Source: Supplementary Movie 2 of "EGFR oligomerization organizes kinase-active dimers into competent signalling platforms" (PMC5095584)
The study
The authors combine single-molecule fluorescence imaging, molecular dynamics simulations, FRET and biochemical assays to study how EGFR molecules are arranged on the surface of Chinese hamster ovary (CHO) cells when the ligand EGF binds.

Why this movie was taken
It is single-particle tracking on live CHO cells at 37 °C, stably expressing about 100,000 wild-type EGFR per cell and treated with 4 nM EGF carrying the fluorophore CF640R. The red signal (label "CF640R") reports fluorescent EGF. Top panel: a small, enlarged, pixelated field with white circles and a coloured square; a line in the square's colour can appear, apparently the track of the selected spot. Bottom panel: a plot of Counts (intensity) against Time, with pale bands and a vertical line that appears to mark the current time. The plot's time range and the square's colour differ between first and last frames, so more than one track may be shown. The time unit, frame interval, scale and exact meaning of the circles are not given.

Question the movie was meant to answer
How do individual fluorescent EGF spots move on the live cell, and what does each spot's intensity over time indicate about how many labelled molecules it contains?

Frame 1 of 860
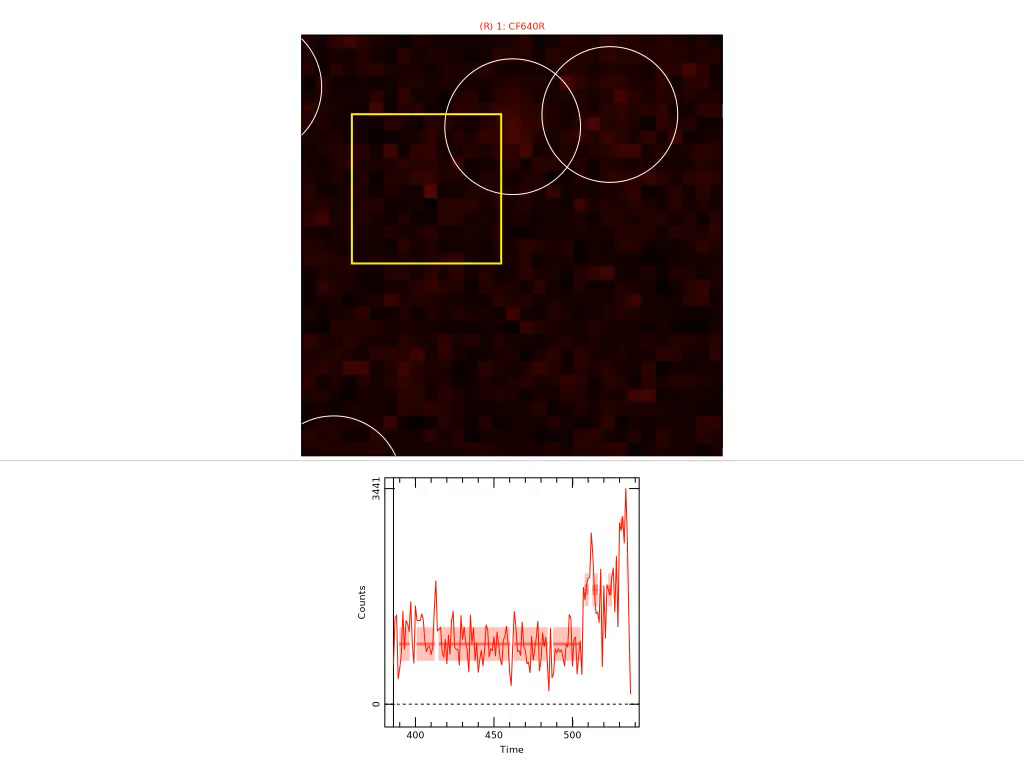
The system is the plasma membrane of a living CHO cell, whose parent line has little or no EGFR of its own, so the signalling receptors are essentially the roughly 100,000 introduced ones. From other work, EGF bridges two extracellular domains of the receptor and stabilises an extended shape that exposes a dimerisation arm. Paired receptors then bring their kinases together asymmetrically and phosphorylate each other's tails. Larger assemblies have also been proposed, and this experiment probes such arrangements by following labelled EGF, presumably receptor-bound, as it diffuses at 37 °C. Receptors without CF640R-EGF stay invisible, so intensity counts ligands, not receptors.

At this moment the selected complex is barely detectable: the boxed membrane holds only faint, noisy signal, and no track has been drawn. The time marker sits at the start of a trace that is already plotted in full. That trace holds near 950 counts until about 505, roughly doubles, briefly approaches triple, then falls almost to zero. The long plateau probably reports one fluorophore, and the later steps could mean additional labelled EGF joining the complex. Spots merely passing within the resolution limit would look the same. The final drop could be bleaching, ligand loss, internalisation or tracking failure.

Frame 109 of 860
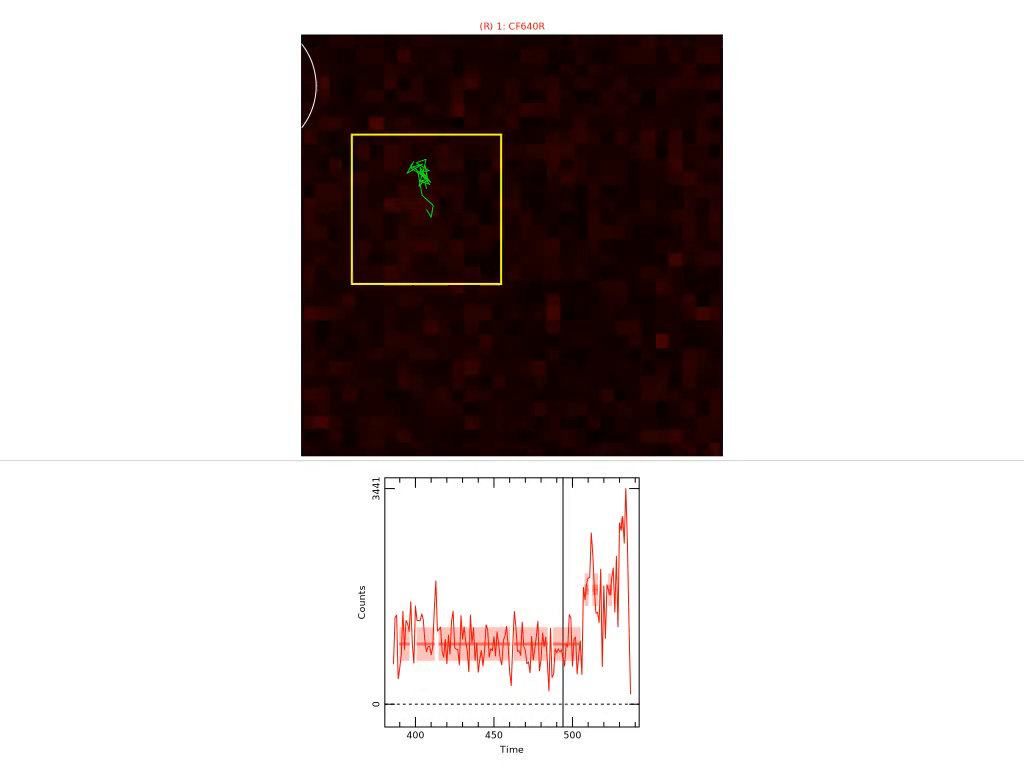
The EGF–receptor complex appears to spend most of this interval in one small patch of membrane, then to wander out of it. From the start to about time 476, its track folds back on itself within roughly two camera pixels. At 486 it is found about three pixels away, and by 494 it has begun to drift back.

The spot is so dim that it seems to be detected only about a third of the time: the box changes colour in the other frames, where the track runs in straight, evenly spaced steps, as if filled in. The detected positions alone still cluster within about a pixel, and the later excursion exceeds that scatter, but its path rests on very few detections. Temporary confinement, perhaps by the cortical actin meshwork, a membrane domain or a clathrin structure, could explain the patch, though a random walk can also look this way by chance.

Counts stay near 950 throughout, so the change in motion comes without a lasting gain or loss of labelled EGF and precedes the doubling near 505. Two nearby circled spots disappear early with no sustained rise in the selected complex, arguing against stable merger; bleaching, ligand release or departure are likelier.

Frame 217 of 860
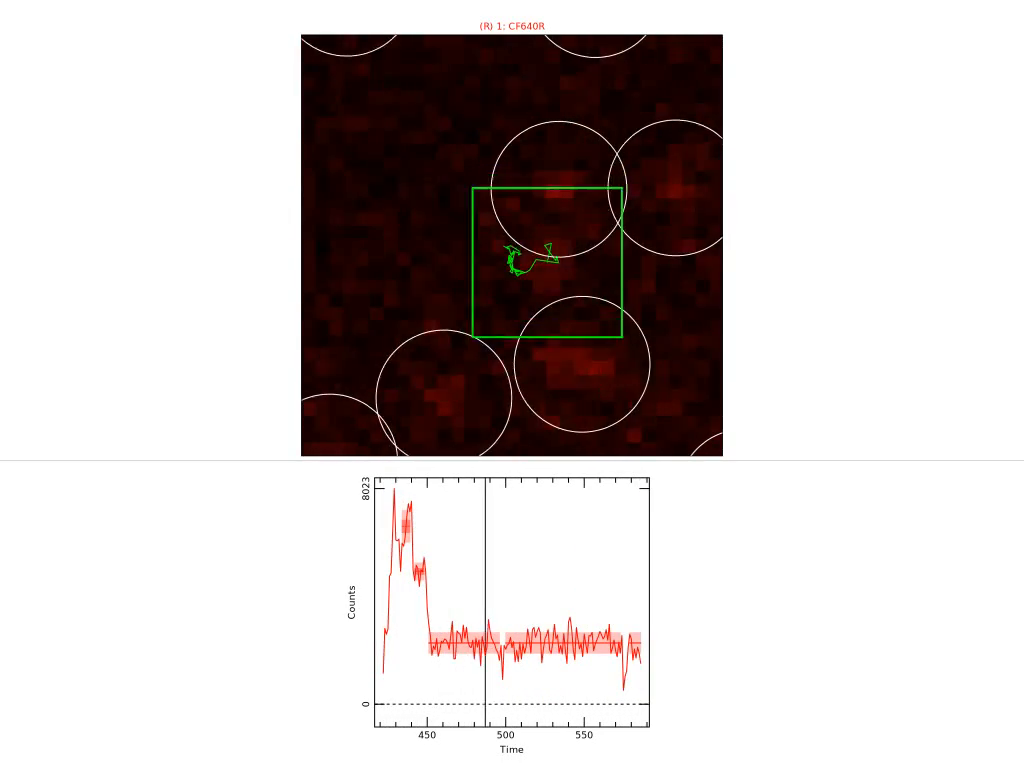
The first complex gains signal twice without slowing. Its counts double near 507 at the spot's existing position, and from then on the brighter spot is found in every sampled frame and moves about seven camera pixels from its old patch. Near 530 counts rise again to about three units, on one compact spot that pauses within a pixel or so. By 536 the spot is already dimmer and the trace drops, so the record ends with most of its signal gone. Added labelled EGF did not immobilise the receptor on joining, although a passing neighbour, or simply better detection of a brighter spot, remains possible.

The movie then turns to a second complex in a more crowded field. Its counts climb within a few time units to about 7,000, perhaps as several labelled EGFs converge, then fall to near 5,000 and, by about 451, to about 2,300. Those levels roughly fit three, two and one units, with bleaching, unbinding or separation as possible causes. That unit exceeds the first track's 950, so uneven illumination or more than one dye per spot leaves absolute number uncertain. The complex stays within a pixel or two until about 477, then jumps roughly two to three pixels by 481, so its release does not coincide with the signal loss.

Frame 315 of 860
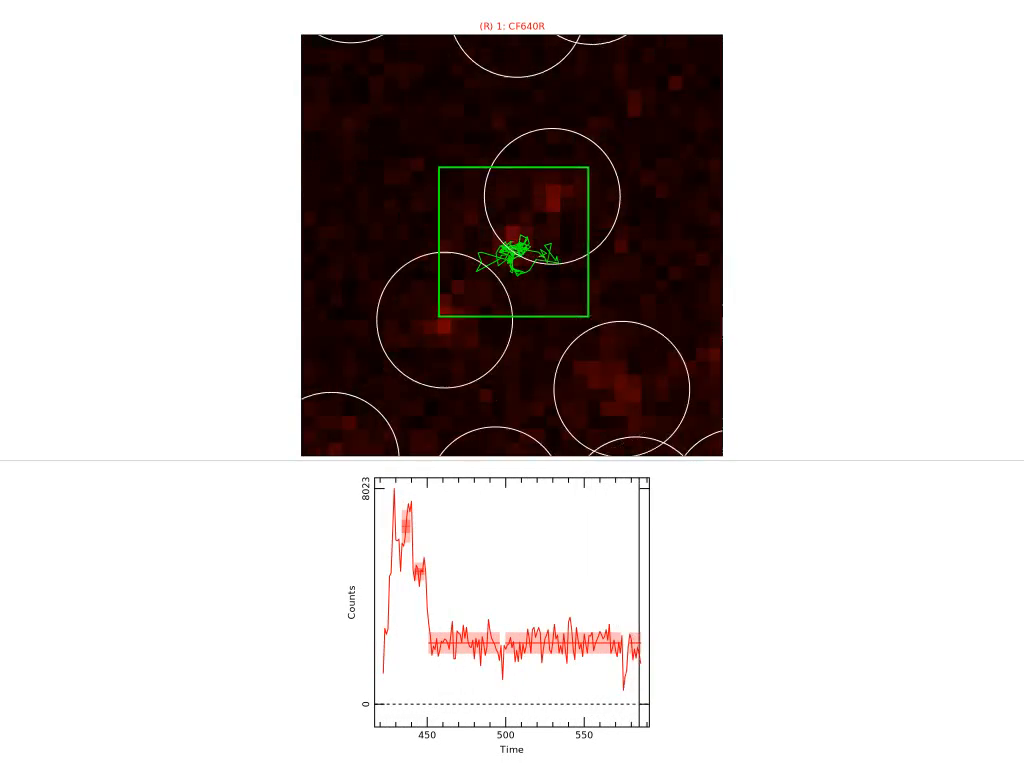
The EGF–receptor complex does not escape for good. It swings about five camera pixels across its earlier patch by about time 503, returns by about 507, then stays within roughly a pixel or two until 586, turning its track into a dense knot. This makes the release noted earlier a brief excursion. Returning to the same place hints at a persistent local trap, perhaps a cortical actin corral or a clathrin structure, although chance return or tracking error on so dim a spot could also contribute.

Counts hold near 2,300 throughout, so roaming and confined phases occur with no lasting change in labelled EGF. Dips near 498 and 575 recover within a few time units, which fits dye blinking, brief defocus or poor fitting better than ligand loss. A neighbouring complex stays a few pixels away and another approaches late, yet the counts do not step up, so proximity alone does not produce detectable merging here.

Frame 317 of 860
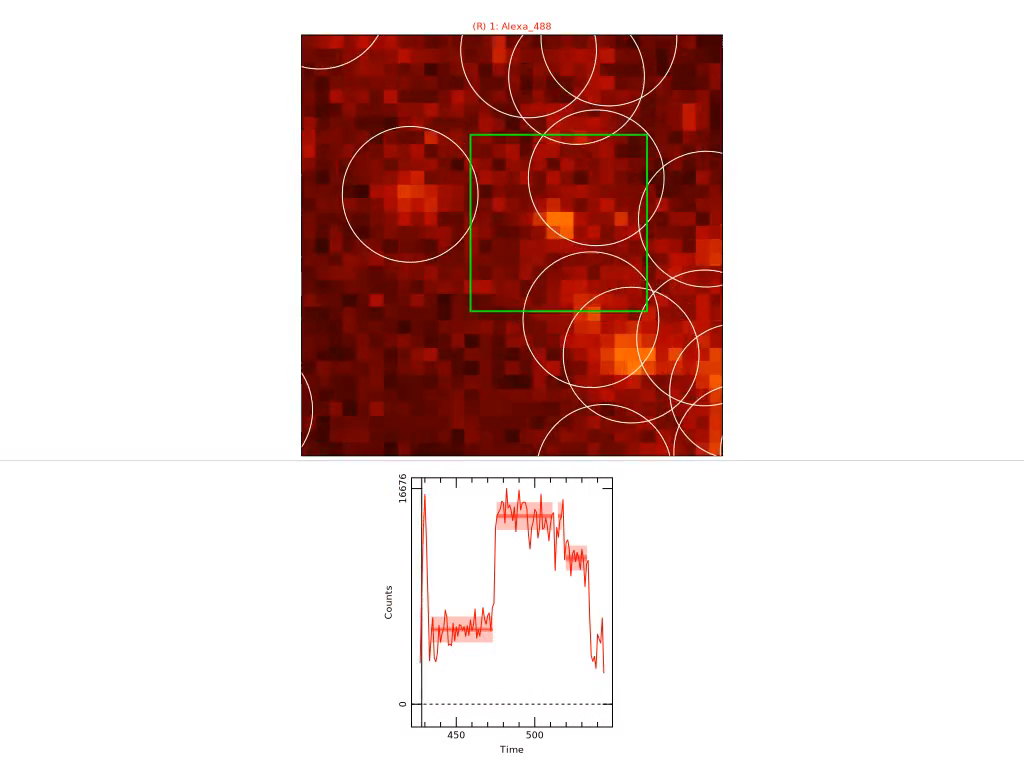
The movie now leaves the confined complex for a third one, so the sudden brightness is not a response of the earlier receptor. The channel is now labelled Alexa_488, which the background does not mention. This signal may come from a different dye on EGF, so its counts cannot be compared with the CF640R levels. The stronger haze could be cell autofluorescence, typically higher at shorter wavelengths, or just display scaling.

At time 428 no track is drawn, and a compact spot lies in the boxed membrane beside several neighbours with overlapping circles. The full trace, still to be played, spikes briefly near 430, holds about 5,800, jumps near 475 to about 14,500, steps down to 11,300 near 520, then drops sharply near 535. The jump, roughly 2.5-fold, could mean that a multi-ligand complex joins, then loses signal by bleaching, unbinding or separation. In membrane this crowded, unresolved neighbours are a serious alternative; the coming motion should help distinguish them.

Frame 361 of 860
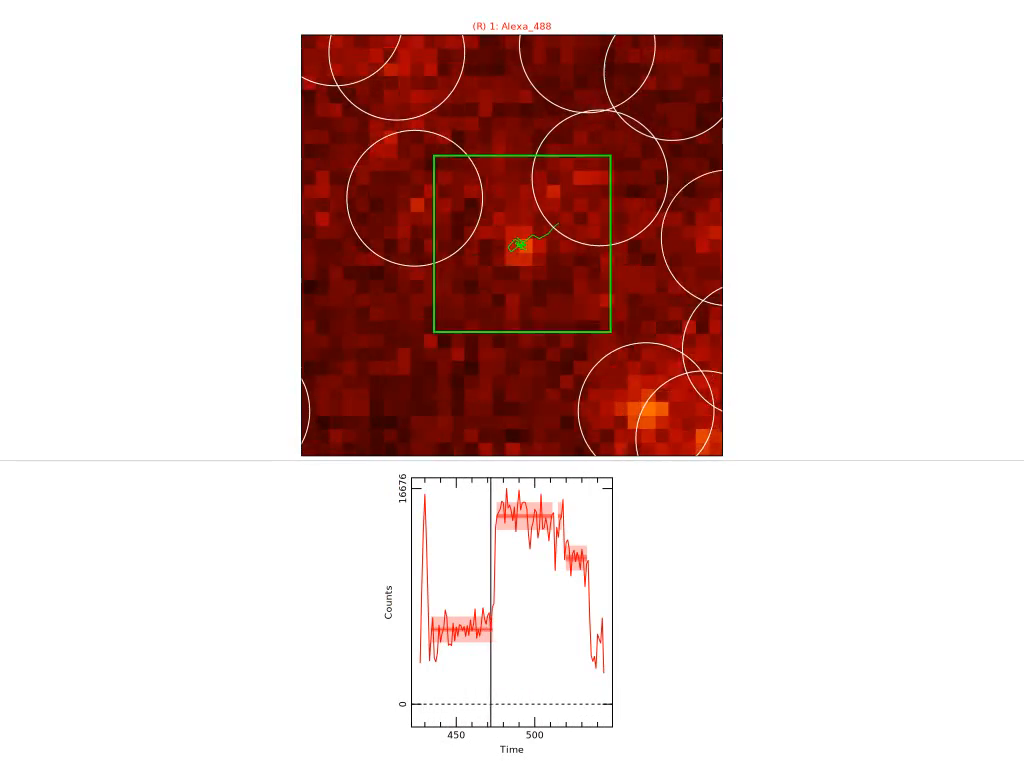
A bright EGF-bearing complex moves quickly and, as its signal drops, gives way to a dim and nearly stationary one, probably caught in a small membrane trap. A bright, compact spot covers about three camera pixels within the first several time units, while counts spike near 15,000. By 434 counts have fallen to about 5,000, and from about 436 to 440 the spot seems too faint to be detected, with its track filled in. From about 442 to 472 the track folds into a knot less than a pixel across. Much of that scatter could be localisation error, so the complex may be almost immobile. A cortical actin corral or a clathrin structure could hold it.

The same complex may have lost labelled EGF as it stopped. Alternatively, the bright mover left or bleached and tracking resumed on a dimmer, already trapped receptor, so the arrest is not proven. Counts then hold near 5,800, so the long confinement brings no lasting gain of labelled EGF.

The crowd beside it has thinned, and just before the jump near 475 the nearest circled neighbours lie about seven pixels away. This weakens my earlier suggestion of unresolved neighbours, although a fast arrival, EGF binding from solution or an undetected spot remains possible.

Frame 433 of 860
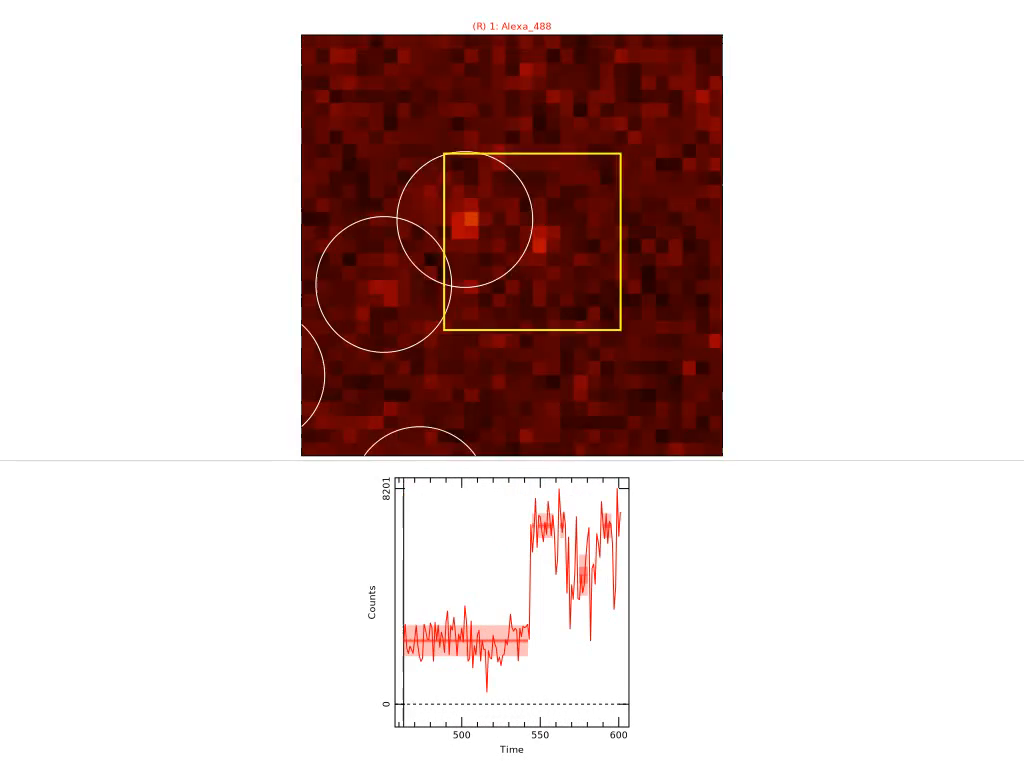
The third EGF–receptor complex stays trapped while it gains and loses signal. After the jump near 475 its spot brightens and the track only thickens its existing knot, so the extra signal is held in the same small patch for some 45 time units. That duration, with no circled neighbour within several pixels for most of it, argues against a passing receptor and favours joint trapping or added labelled EGF. The same trap could hold separate receptors without physical contact.

When counts step down near 520, no spot visibly leaves; a neighbour has instead approached to about six pixels, so bleaching or ligand release is likelier than splitting. The step of about 3,200 is far smaller than the 8,700 gain, supporting a multi-ligand assembly. Near 535 most of the remaining signal goes within about three time units, from about 11,000 to 3,500, and the spot falls below detection. Such a large loss suggests several units leaving together. A circled neighbour about eight pixels away brightens at 536, but it was already present, so it need not be the lost part. Counts partly recover near 541.

The movie then turns to a fourth complex, at time 463, with a neighbour five or six pixels away. Its trace, yet to be played, holds near 2,400 until about 543, then jumps to 6,800, dips to 4,900 and recovers, roughly one, three, two and three units.

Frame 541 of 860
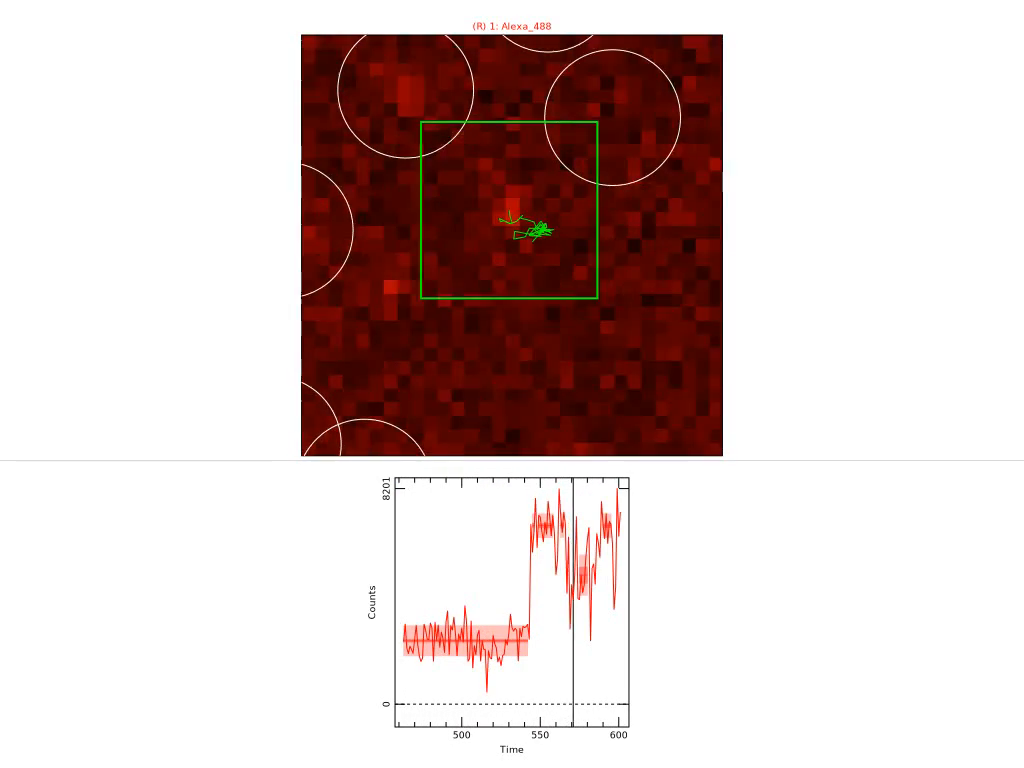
The fourth EGF–receptor complex gains signal in place, then moves off, so its trapping ends soon after the gain. Until about time 542 its track stays in a knot roughly a pixel or two across while counts hold near 2,400. The spot is missed in about two thirds of the sampled frames here and its path seems filled in, but the detected positions stay mostly within a pixel. Counts jump to about 6,800 near 544, and the brighter spot remains on the knot until about 551. It first shifts off by 553, briefly swings back, then by 571 lies two or three pixels away, reached by longer steps.

Added labelled EGF therefore does not necessarily immobilise a receptor. A complex carrying about two units may have joined on the knot and moved off with the original some ten time units later. The tracker may instead have followed a brighter visitor that paused there, leaving the dim complex behind, so physical merger is unproven.

The nearest circled neighbours are more than ten pixels away, but a faint uncircled spot appears five or six pixels away at 543. It is still separate at 547, after the jump, so it is not itself the added signal, though it shows that labelled EGF can approach undetected. As counts begin to dip near 570, the spot dims without a clearly resolved partner leaving beside it, which fits dye blinking or imperfect fitting as well as brief separation.

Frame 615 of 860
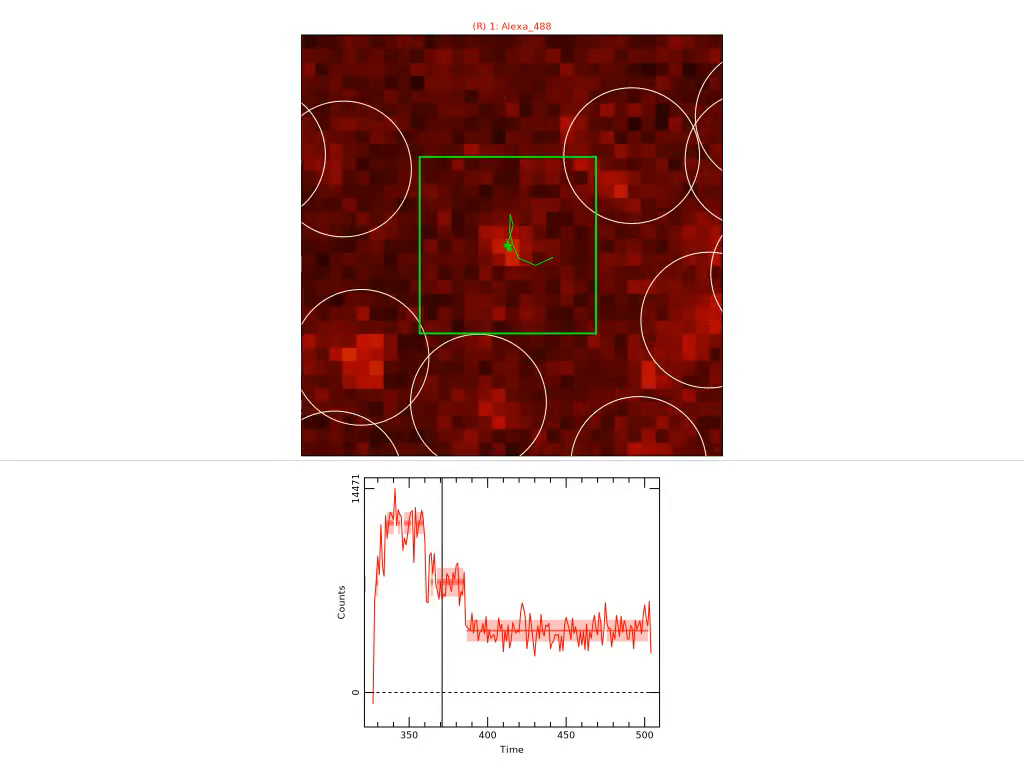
The fourth EGF–receptor complex roams on as an unsteady pair or group: by time 595 it has moved another pixel or two and has not returned to its old knot. As counts swing between about 2,500 and 6,800, its spot broadens, and at 581 it briefly shows two lobes two or three pixels apart before becoming compact and bright again. That suggests labelled complexes travelling close together, separating and rejoining, although noise or fitting could contribute. No clear spot remains on the old knot, which weakens the tracker-switch alternative, although the original dim signal would be easy to miss.

The movie then follows a fifth complex that appears suddenly and stops. Nothing is detected at time 327, but by 329 a clear spot is present, as expected if labelled EGF bound from solution or a fast complex moved in. It makes steps of a few camera pixels, then from about 335 to 371 holds within less than a pixel, probably trapped. Counts reach about 12,000 as it stops, and around 333 its spot is broad and lopsided before becoming compact, which suggests labelled complexes converging.

Near 360 counts fall to about 7,800, yet the dimmer spot stays put and no partner visibly leaves. Bleaching or ligand release therefore seems likelier than separation, and losing signal does not free the complex. The plotted next level, near 4,400, would fit roughly three, two and one units.

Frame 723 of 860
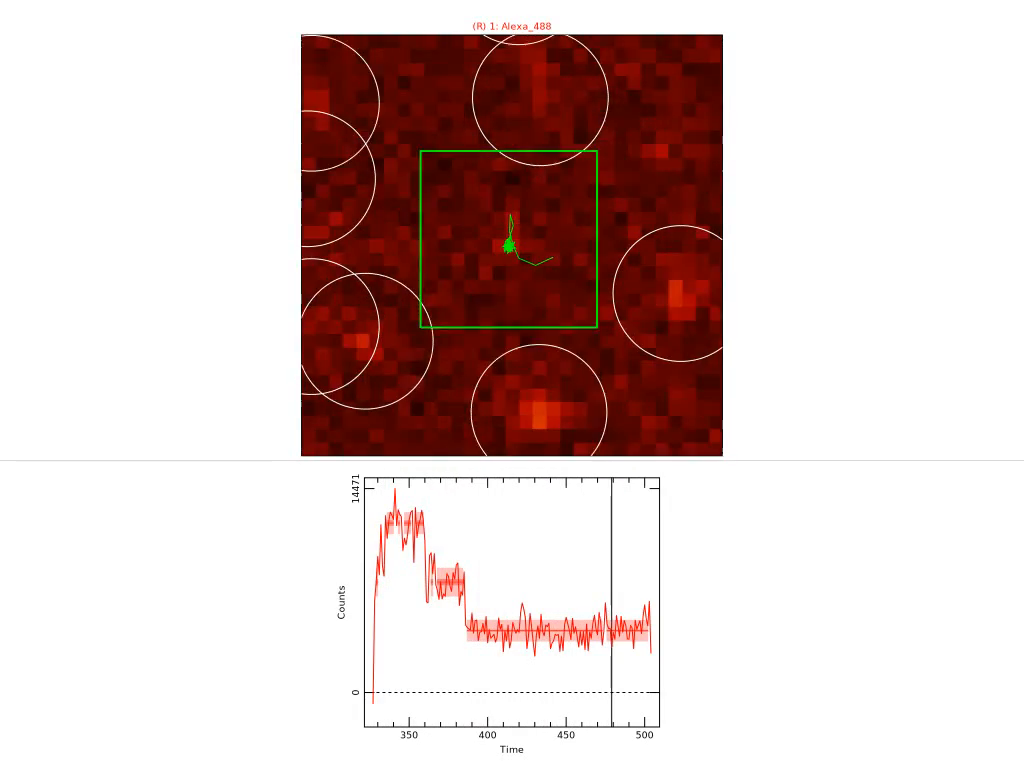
The fifth EGF–receptor complex loses another portion of its labelled EGF signal yet stays trapped. Counts fall from about 7,800 to 4,400 near time 386 and hold there to 478, as the earlier note anticipated. Its dimmer spot stays within roughly a pixel, so confinement has now lasted some 140 time units across two losses. The slight thickening of the track's knot fits poorer localisation of a fainter spot as well as slow drift inside the trap.

Two drops of similar size that leave a similar remainder suggest three comparable units, and stepwise bleaching explains this easily. Just after the second drop the nearest circled neighbour is about eight pixels away, so ligand release or a fast-departing partner cannot be excluded.

A brighter neighbouring spot, possibly one complex throughout, lies about ten pixels away at 425, five at 443 and more than twelve by 478. The selected complex neither gains lasting signal nor moves with it, so this encounter shows no detectable association.

